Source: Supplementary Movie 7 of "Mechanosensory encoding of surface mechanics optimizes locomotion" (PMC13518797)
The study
The authors ask what the gentle-touch receptor neurons (TRNs: ALM, AVM, PVM, PLM) of Caenorhabditis elegans respond to while the animal moves freely, and what the mechanosensitive ion channel subunit MEC-4 does in them. They combine calcium imaging, behaviour tracking, traction force microscopy and modelling.

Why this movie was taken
It is the mec-4 mutant recording, paired with a control animal in another movie. One young adult crawls freely, without food, on a soft polyacrylamide gel (1.25 kPa). The TRNs express GCaMP6s (calcium sensor, green channel) and tagRFP (calcium-insensitive reference, red channel); the authors use the green/red ratio at the cell bodies as the activity measure. Body autofluorescence is also visible. Single overlay panel, dual-camera epifluorescence, 20x objective. A motorised stage follows the worm, so movement across the field is not its true displacement; focus is adjusted by hand. 8 frames per second for 2 min; printed clock 0 to 119 s. Scale bar 200 µm. The frames do not label individual neurons or head and tail.

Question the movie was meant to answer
How does TRN calcium signal behave during free crawling on a soft substrate in an animal with mutated mec-4, and does it relate to the animal's movement?

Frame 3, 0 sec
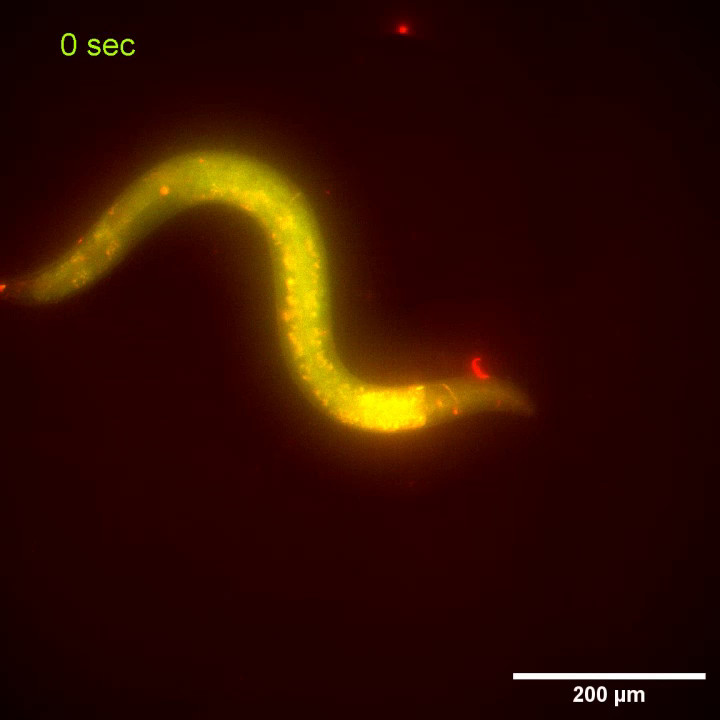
The touch receptor neurons lie along the body wall with long processes attached beneath the cuticle. In wild-type animals, gentle touch opens DEG/ENaC channels built around MEC-4, and the resulting depolarisation admits calcium through voltage-gated channels. ALM and AVM in the front half favour reversals, while PLM in the tail favours forward movement. Crawling itself also loads these neurons, since muscle waves bend the body and push it against the gel. The experiment asks whether this self-generated strain changes TRN calcium when mec-4 is mutated: GCaMP6s would rise relative to tagRFP, whereas motion or focus should affect both.

At the start, the worm holds a smooth S-shaped bend, so its locomotor muscles are producing the alternating dorsal and ventral contraction used for crawling; direction cannot be read from one frame. Gut granules glow in both channels, most strongly in a block that ends abruptly, probably the front of the intestine meeting the pharynx. The fine process just beyond it resembles a TRN branch toward the nerve ring, which would make that end the head. A tagRFP-rich spot at the opposite tip could be PLM, and a round one in the posterior half might be PVM. None stands out as strongly GCaMP-bright, but resting calcium cannot be judged without the ratio.

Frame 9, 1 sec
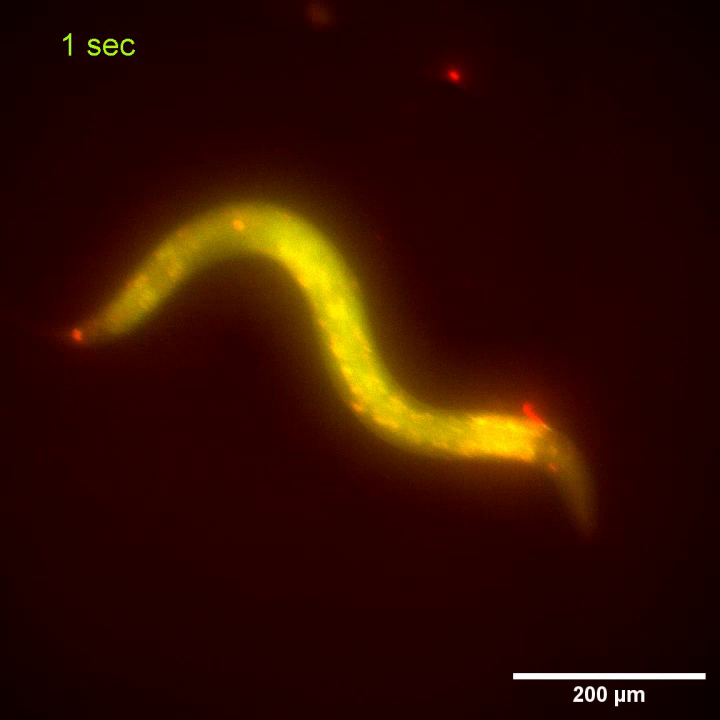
The worm is crawling forward, with the tentatively identified head leading: its anterior slides past a particle that stays fixed on the gel, while the tail follows more slowly as the body bends open. Only the final shift of the whole scene is stage movement. Head muscles start a new bend opposite to the one just behind it, most of the swing occurring within the first second. The older bend moves tailward along the body, carrying the crest closer to the putative PVM. In *C. elegans* generally, such waves arise from alternating dorsal and ventral muscle contraction, with proprioceptive coupling helping them propagate, so TRN MEC-4 need not be intact for a single stroke.

The tissue around the PVM candidate is therefore probably entering a more curved, strained position, yet this cell and the tail PLM candidate stay dominated by tagRFP, with no obvious GCaMP flash. That is only suggestive: blur in the last frame hides small ratio changes, and one stroke cannot show how mec-4 matters.

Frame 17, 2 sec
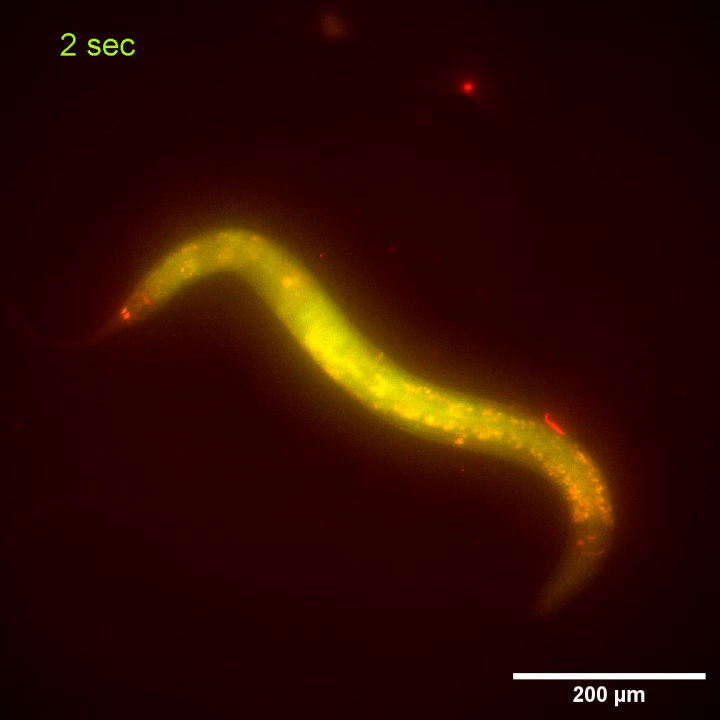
The mutant keeps crawling forward: the next undulation travels tailward while body muscle pushes against the gel. Relative to the fixed particle, the front of the intestine advances about 75 µm in one second and the putative PVM about 60 µm. The head curls further into its new bend and the middle of the body straightens, so rhythm generation and head-to-tail coupling look intact in this stroke.

This cycles strain past the PVM candidate: it sat near the crest one second ago and now lies on the straighter flank ahead of it. It shows no obvious GCaMP flash while unbending, although overlying gut fluorescence and the sharper focus could hide a modest ratio change.

Focus also refines the anatomy. The tail spot resolves into close neighbours ahead of a thin tail whip, consistent with left and right PLM and still tagRFP-dominated, so they are not at the very tip. Fine arcs around the pharynx probably include TRN branches at the nerve ring, supporting the head assignment.

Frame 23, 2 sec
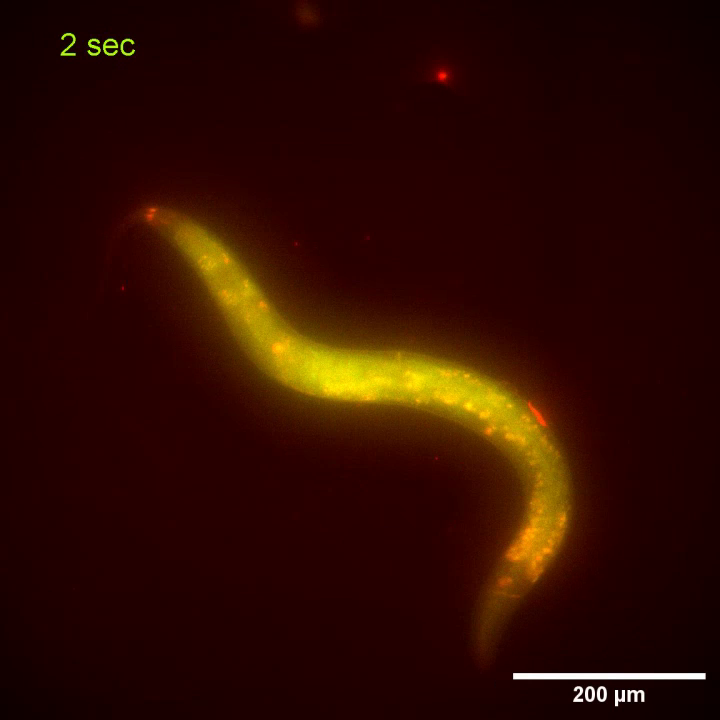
The mutant's forward run continues, and looks brisker. In about three-quarters of a second the putative PVM advances roughly 80 µm against the gel, and the body as a whole slides forward at about 90 µm/s, against about 60 µm/s in the second before. The anterior crest shifts only slightly against the gel as the body threads through it, and the tail runs out of the posterior bend with its thin whip trailing along the curve. Most of the muscle force therefore probably finds purchase on this soft gel, although some of each wave is lost to slip.

The PVM candidate passes from a straighter flank into the next bend, of opposite sign, while the PLM region straightens. Neither shows a distinct GCaMP flash. This fits weak strain-evoked calcium entry without normal MEC-4, but PLM is a poor witness, because it is just as tagRFP-dominated in the paired control movie. In other work, touch receptor neurons showed no visible calcium response to slow stimuli or steps, only to rapid oscillations [PMC10635833], so slow bending might not excite even intact channels.

The tagRFP-like rod beside the anterior body stays nearly fixed to the gel while tissue slides past, so it is probably not a TRN process.

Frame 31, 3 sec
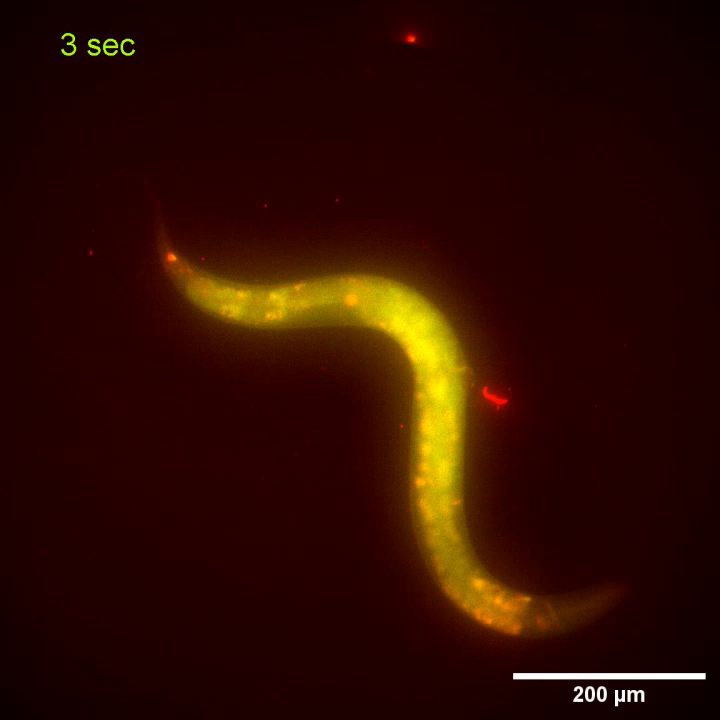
The mutant carries its undulation about a third of a cycle further (one cycle takes roughly 3 s), and the body slides forward along its own length by about 80 µm in one second; the PVM candidate and the anterior body move about 110 µm. Head muscles reverse their bend early in the interval, and that bend then spreads into the neck while the older anterior bend travels tailward and sharpens at midbody.

The anterior midbody cuts inside its old track by roughly 75 µm, and the crest moves backward against the gel. Over these first seconds the wave runs tailward along the body at about 120 µm/s while the animal advances at about 80 µm/s, so roughly a third of each wave is lost to slip: the soft gel gives incomplete purchase, although the wave still yields good thrust. The rod beside the body is nudged, then curls as the body slides away, confirming that it is external debris.

The PVM candidate passes through one bend to the straighter flank before the opposite one, and the PLM region curves. Neither shows a distinct GCaMP6s flash. The brighter midbody is probably gut or other autofluorescence rather than neuronal calcium. This is still consistent with weak strain-evoked entry, but subtle or delayed ratio changes would escape notice.

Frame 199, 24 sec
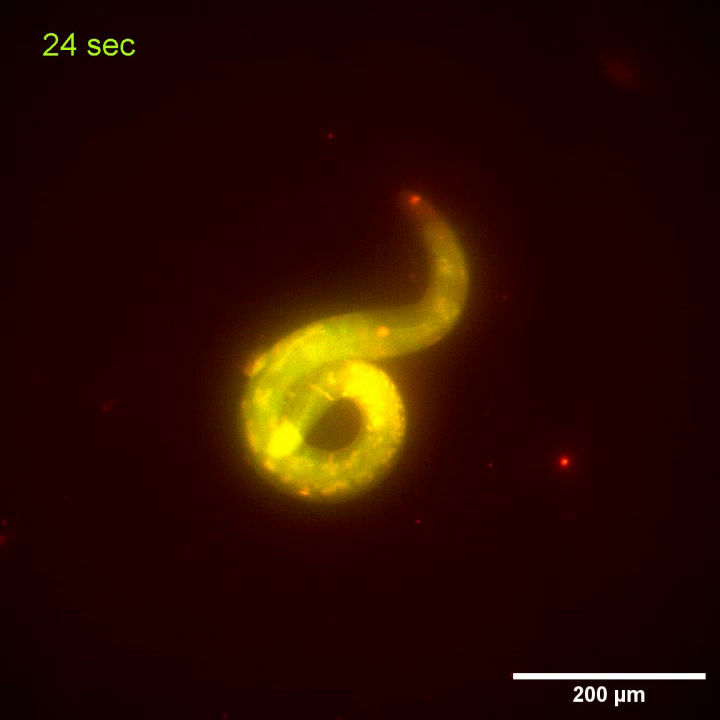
The mutant has left its forward run for a long reversal and a deep, omega-like turn. Forward speed fades after about 7 s and the animal almost stops between 9 and 11 s. From about 11.4 s it backs up tail first for some 12 s at roughly 145 µm/s, with waves running from tail to head every 2.75–3 s and bends clearly deeper than in the forward run. Near the end of this, between 21 and 23 s, about 300 µm of body slides backward past a particle stuck to the gel. The head then curls strongly to one side, the body stalls, and in the last second the PVM candidate and tail follow the head forward again while the head slides over the midbody.

In *C. elegans* generally, AVA drives reversals, and neurons such as RIV, SMB and SAA are active in turns [PMC10617738]; reversals of four or more body bends usually end in a ventral omega turn [PMC3614513]. This reversal lasts about four cycles, so the sequence looks normal without intact MEC-4. What triggered it is unknown, since worms off food reverse spontaneously.

The PLM spot does not gain GCaMP6s during the reversal: its share relative to tagRFP drifts down slightly as the spot dims, probably from focus. The PVM candidate holds steady through extreme bending. The coil's bright patches are probably overlapping head and gut fluorescence, and anterior TRNs are unreadable there.

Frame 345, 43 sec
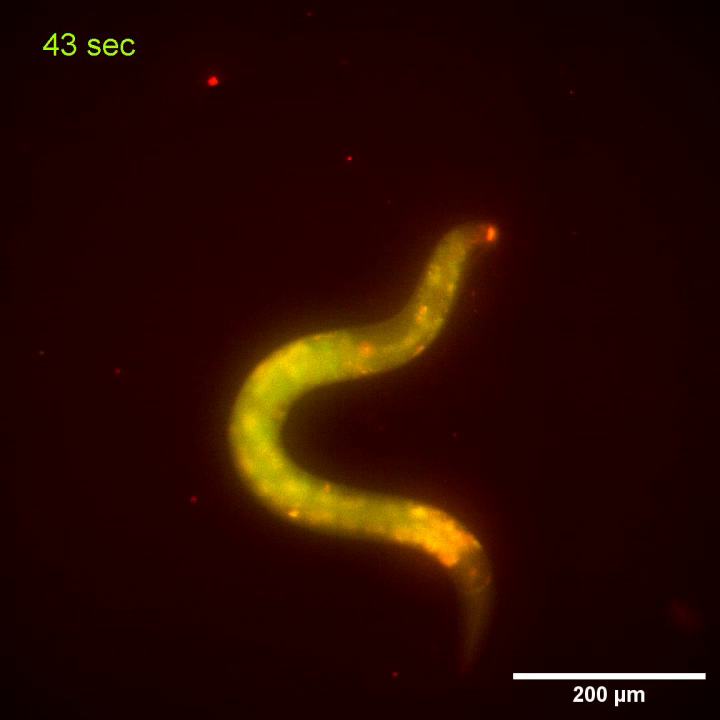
The mutant is pulling out of a second deep turn, separate from the one at 24 s. The first coil loosened by about 28 s, the tail drawn through while the body followed the head. A forward run then accelerated from about 80 µm/s to about 150 µm/s by 35 s. Near 38.5 s, with no reversal first, head muscles bent the head hard to the same side as before. In other work omega turns are ventral [PMC3614513], so this side is probably ventral. By 40 s the head has crossed the posterior body and slides out past the tail, the rest of the body threading through the loop. From about 41 s head muscles start a new bend that spreads tailward, and by 43 s the tail hairpin has opened into forward crawling.

The turn gives the TRNs strong mechanical input: the head brushes the PLM region, and the PVM candidate rounds the loop's tight apex without a distinct GCaMP6s flash. PLM's GCaMP share is highest early in the run, near 31 s, and declines while the animal speeds up, so it does not follow speed; its tagRFP is partly saturated, so focus may explain the drift. A spot in the anterior midbody, probably ALM or AVM, is more GCaMP-rich than PVM but shows no sustained rise as it enters a bend. This fits weak strain-evoked calcium entry, although only the measured ratio could exclude small responses.

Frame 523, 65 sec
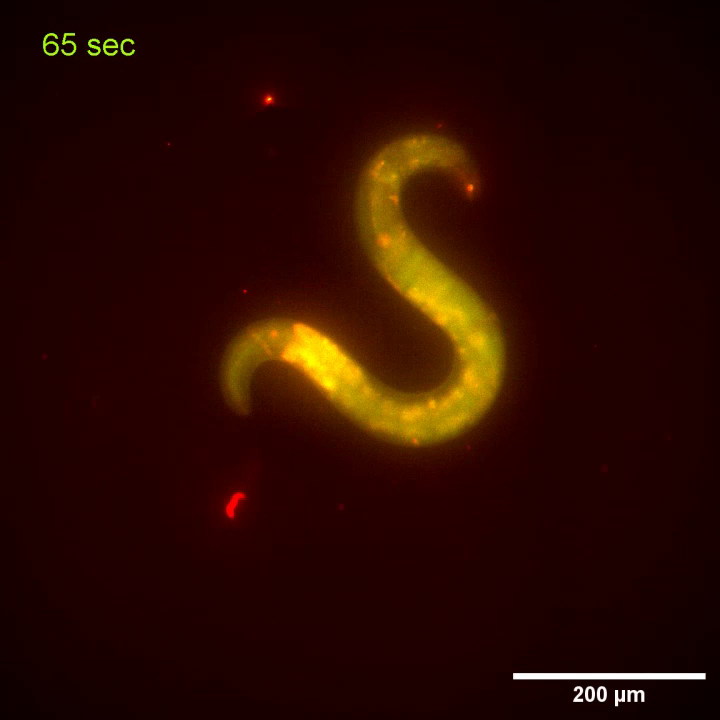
The mutant is now in a sustained reversal, having crawled forward at about 135 µm/s, one bend every 3.25–3.5 s, from 43 s until about 58.5 s. It then switches direction within about half a second, with no long stall, while near a rod stuck to the gel. From 59 s bends start at the tail and run toward the head about every 2.75 s, and the body backs up at 135–150 µm/s. In the last 3.5 s the front of the intestine retreats about 350 µm against the gel and the posterior body about 200 µm net. The bends are deeper than in the forward run; the head is pulled through last, curling almost onto the anterior body before opening.

In *C. elegans* generally, AVA and A-type motor neurons drive backward waves, and touch-activated ALM and AVM only bias that circuit, so normal MEC-4 need not be present for an untouched animal to reverse. The trigger is not visible.

The reversed wave strains the tail first, yet neither PLM nor the PVM candidate flashes at the switch or during the backward waves. PLM's GCaMP share is slightly lower than in the run before and carries a faint ripple at the bending rhythm, which focus and tagRFP saturation could produce. A spot in the anterior midbody, probably ALM or AVM, looks more GCaMP-rich, but gut fluorescence overlaps it. Weak strain-evoked calcium entry therefore remains possible in both crawling directions, but unproven.

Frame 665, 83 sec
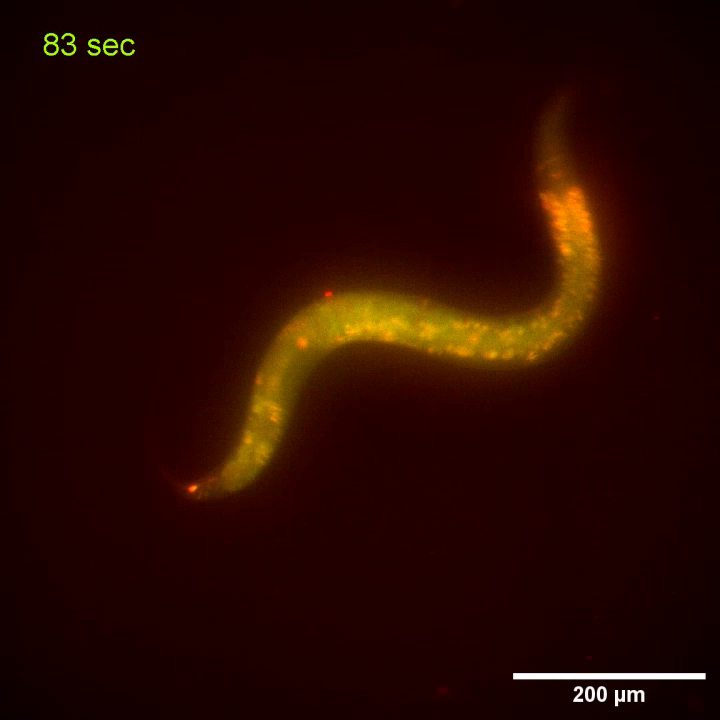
The mutant has ended its reversal with another deep omega-like turn and is crawling forward again. It keeps backing until about 75 s, some 16 s in all. The head then curls tightly to the same side as in both earlier turns, crosses the body, and from 76 to 78.5 s slides along the posterior body and out past the tail. That opens the loop by 79 s, when thrust returns at once: from then the front of the intestine advances about 320 µm and the PVM candidate about 230 µm against a gel particle in roughly 3.75 s, and the body slides along its own length at about 150 µm/s. Bends travel tailward every 2.3–2.7 s. The wave still slips, outrunning the body by about a third. In *C. elegans* generally, AVB and B-type motor neurons drive forward waves; they evidently still do so here without normal MEC-4.

The PVM candidate rides through crests of opposite sign about 1 s apart, and the tail swings widely, yet neither it nor PLM flashes in step with the bends; coiling hides PLM from about 76 to 78.5 s. The gut becomes less GCaMP-weighted across the turn, mostly between 77 and 83 s, as the animal uncoils and focus changes; this is probably optical or autofluorescence, not neuronal calcium. The readout again fits weak strain-evoked entry, though small ratio changes remain possible.

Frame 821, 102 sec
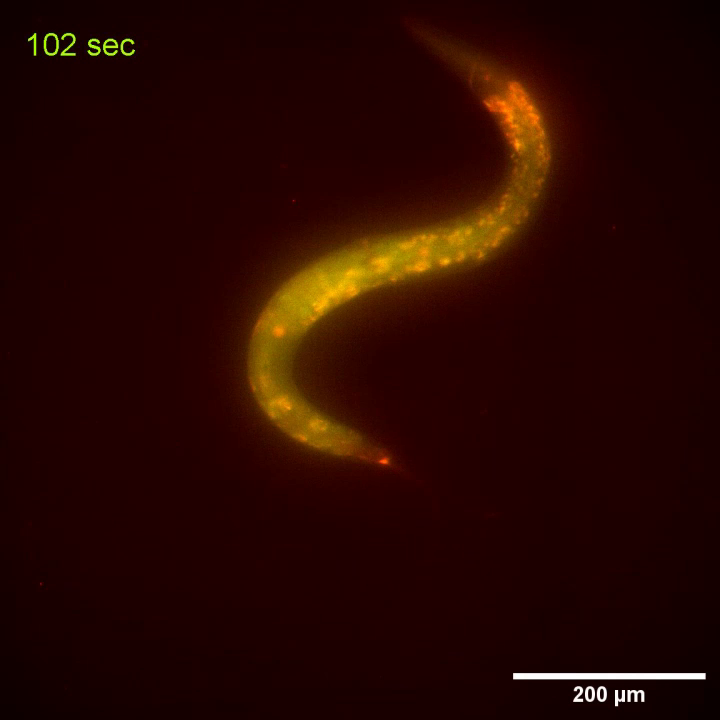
The mutant has kept crawling forward on the soft gel without a break since 83 s, mostly at 115–155 µm/s and without another reversal or deep turn. Bends start at the head and travel tailward about every 3 s, slightly slower than before. Against gel particles the PVM candidate moves headward about 280 µm in the last 3 s, so the motor circuit still produces good thrust, though midbody crests still drift tailward somewhat.

Body muscle takes the PVM candidate from one crest through the opposite bend and back, yet its balance of GCaMP6s and tagRFP stays almost flat, as does PLM's once it is back in focus; between about 90 and 96 s the tail dims in both channels and cannot be read. GCaMP6s is slow enough to blur strain pulses at this rhythm into a raised baseline, but no rise above 83 s appears either. This fits weak strain-evoked entry without excluding small ratio changes, and steady crawling may simply be too slow a stimulus for these neurons.

These candidate cells also persist as compact spots. In other work, the hyperactive *mec-4(d)* channel kills TRNs [PMC4825646], so the mutation here is probably not of that kind.

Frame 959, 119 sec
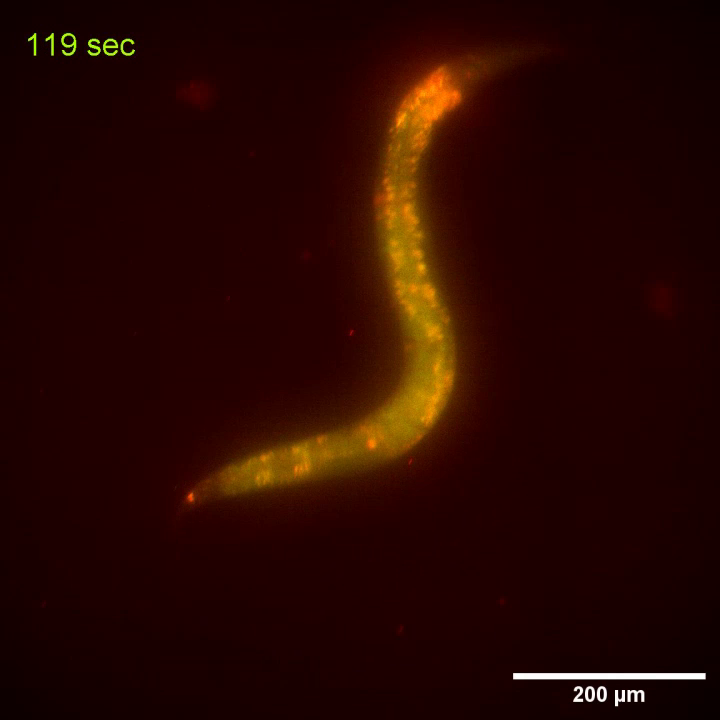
The mutant ends the recording still crawling forward, but it has slowed. Until about 107 s it held roughly 150 µm/s with a bend every 3.25 s or so; from about 108 s it drops to about 90 µm/s, with somewhat shallower bends and a cycle stretched to just over 4 s. Head muscles swing the head one way and back while each bend travels tailward, and the tail passes from a hook on one side, through straight, toward the other. In the last second or so, the front of the intestine advances roughly 120 µm past a gel particle while a midbody crest slides tailward by a similar distance. Only about half of the wave speed now becomes forward motion, against about two-thirds before, so slip has grown as the gait weakened.

The tissue around the PVM candidate bends both ways, yet the cell's balance of GCaMP6s and tagRFP stays flat through the slowdown, and PLM shows no flash where it is in focus.

Across runs, reversals and deep turns, altered MEC-4 therefore leaves locomotion working while visible TRN calcium stays uncoupled from it. Blocked strain-evoked entry is one explanation; a stimulus too slow for these neurons, slow GCaMP6s, partly saturated tagRFP or gut glow could also hide responses.

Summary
Touch receptor neurons (TRNs) lie attached beneath the cuticle, so each muscle wave that bends the body should strain them too. In wild type, MEC-4 channels convert touch-evoked strain into depolarisation and calcium entry. This mec-4 mutant crawls forward until about 7 s, almost stops at 9–11 s, then reverses from about 11.4 to 23.5 s and coils into an omega-like turn, loosening by 28 s. A forward run from 28 to 38 s ends in a second deep turn, without reversal, that opens by 43 s. It crawls forward until about 58.5 s, reverses until about 75 s, makes a third deep turn to the same side, and runs forward from 79 s to the end, slowing at about 108 s. Its rhythm generator, wave propagation and direction switching therefore work with altered MEC-4, despite slip on the gel. Throughout, the paired tail spots (probably PLM) and the posterior round spot (probably PVM) stay tagRFP-dominated as the body bends around them. Neither shows a clear GCaMP6s flash, although slow or small changes could be hidden.

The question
This movie answers only partly. In the mutant no clear calcium transient follows bending, direction or speed. PVM is the best evidence: its GCaMP/tagRFP balance stays nearly flat. In the paired control movie a compact soma at the same relative position is distinctly GCaMP-rich (about 0.9 of tagRFP above its surroundings, against about 0.35 here), while body glow is similarly balanced. An anterior soma, probably ALM or AVM, also looks richer in the control, less strikingly. PLM says little, because it is equally tagRFP-dominated in both animals. PLM's GCaMP share wanders, slightly lower in reversals than in most forward runs, but it follows tagRFP saturation and focus. So the comparison fits lower resting or movement-driven calcium without MEC-4 in PVM, but one animal of each kind, display-scaled overlays and possible expression differences cannot show that mec-4 is the cause. The premise also needs care: in other work TRNs gave no visible calcium to slow stimuli or steps, only to rapid oscillations [PMC10635833].

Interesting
The body's GCaMP-channel glow weakens relative to tagRFP by about 15–20% between 0 and 119 s, with a step as the animal uncoils at 77–83 s. I am fairly sure of the change. The control drifts less, in the same direction, so bleaching probably contributes, with focus and gut granule chemistry added. Imaging animals without sensors, under the same light, would separate these.

The gait weakens at the end: the bend cycle lengthens from about 2.5 s at 79–90 s to about 3.25 s near 100 s and just over 4 s after 108 s, while speed falls from about 150 to 90 µm/s and the share of wave speed turned into progress from about two-thirds to half. Both long reversals end in deep turns, as in wild type [PMC3614513]. Slowing could reflect light, arousal or drying of the gel; confidence in the cause is low from one animal. Tracking many mutants and controls across stiffnesses and light doses would test it.

The PVM candidate is round, about 8–11 µm across, and shows no clear process. It lies about a third of the body ahead of PLM, matching the control's soma, which supports PVM; a coelomocyte holding tagRFP, or neuron-derived debris, remains possible. Confocal imaging with PVM and coelomocyte markers would decide.

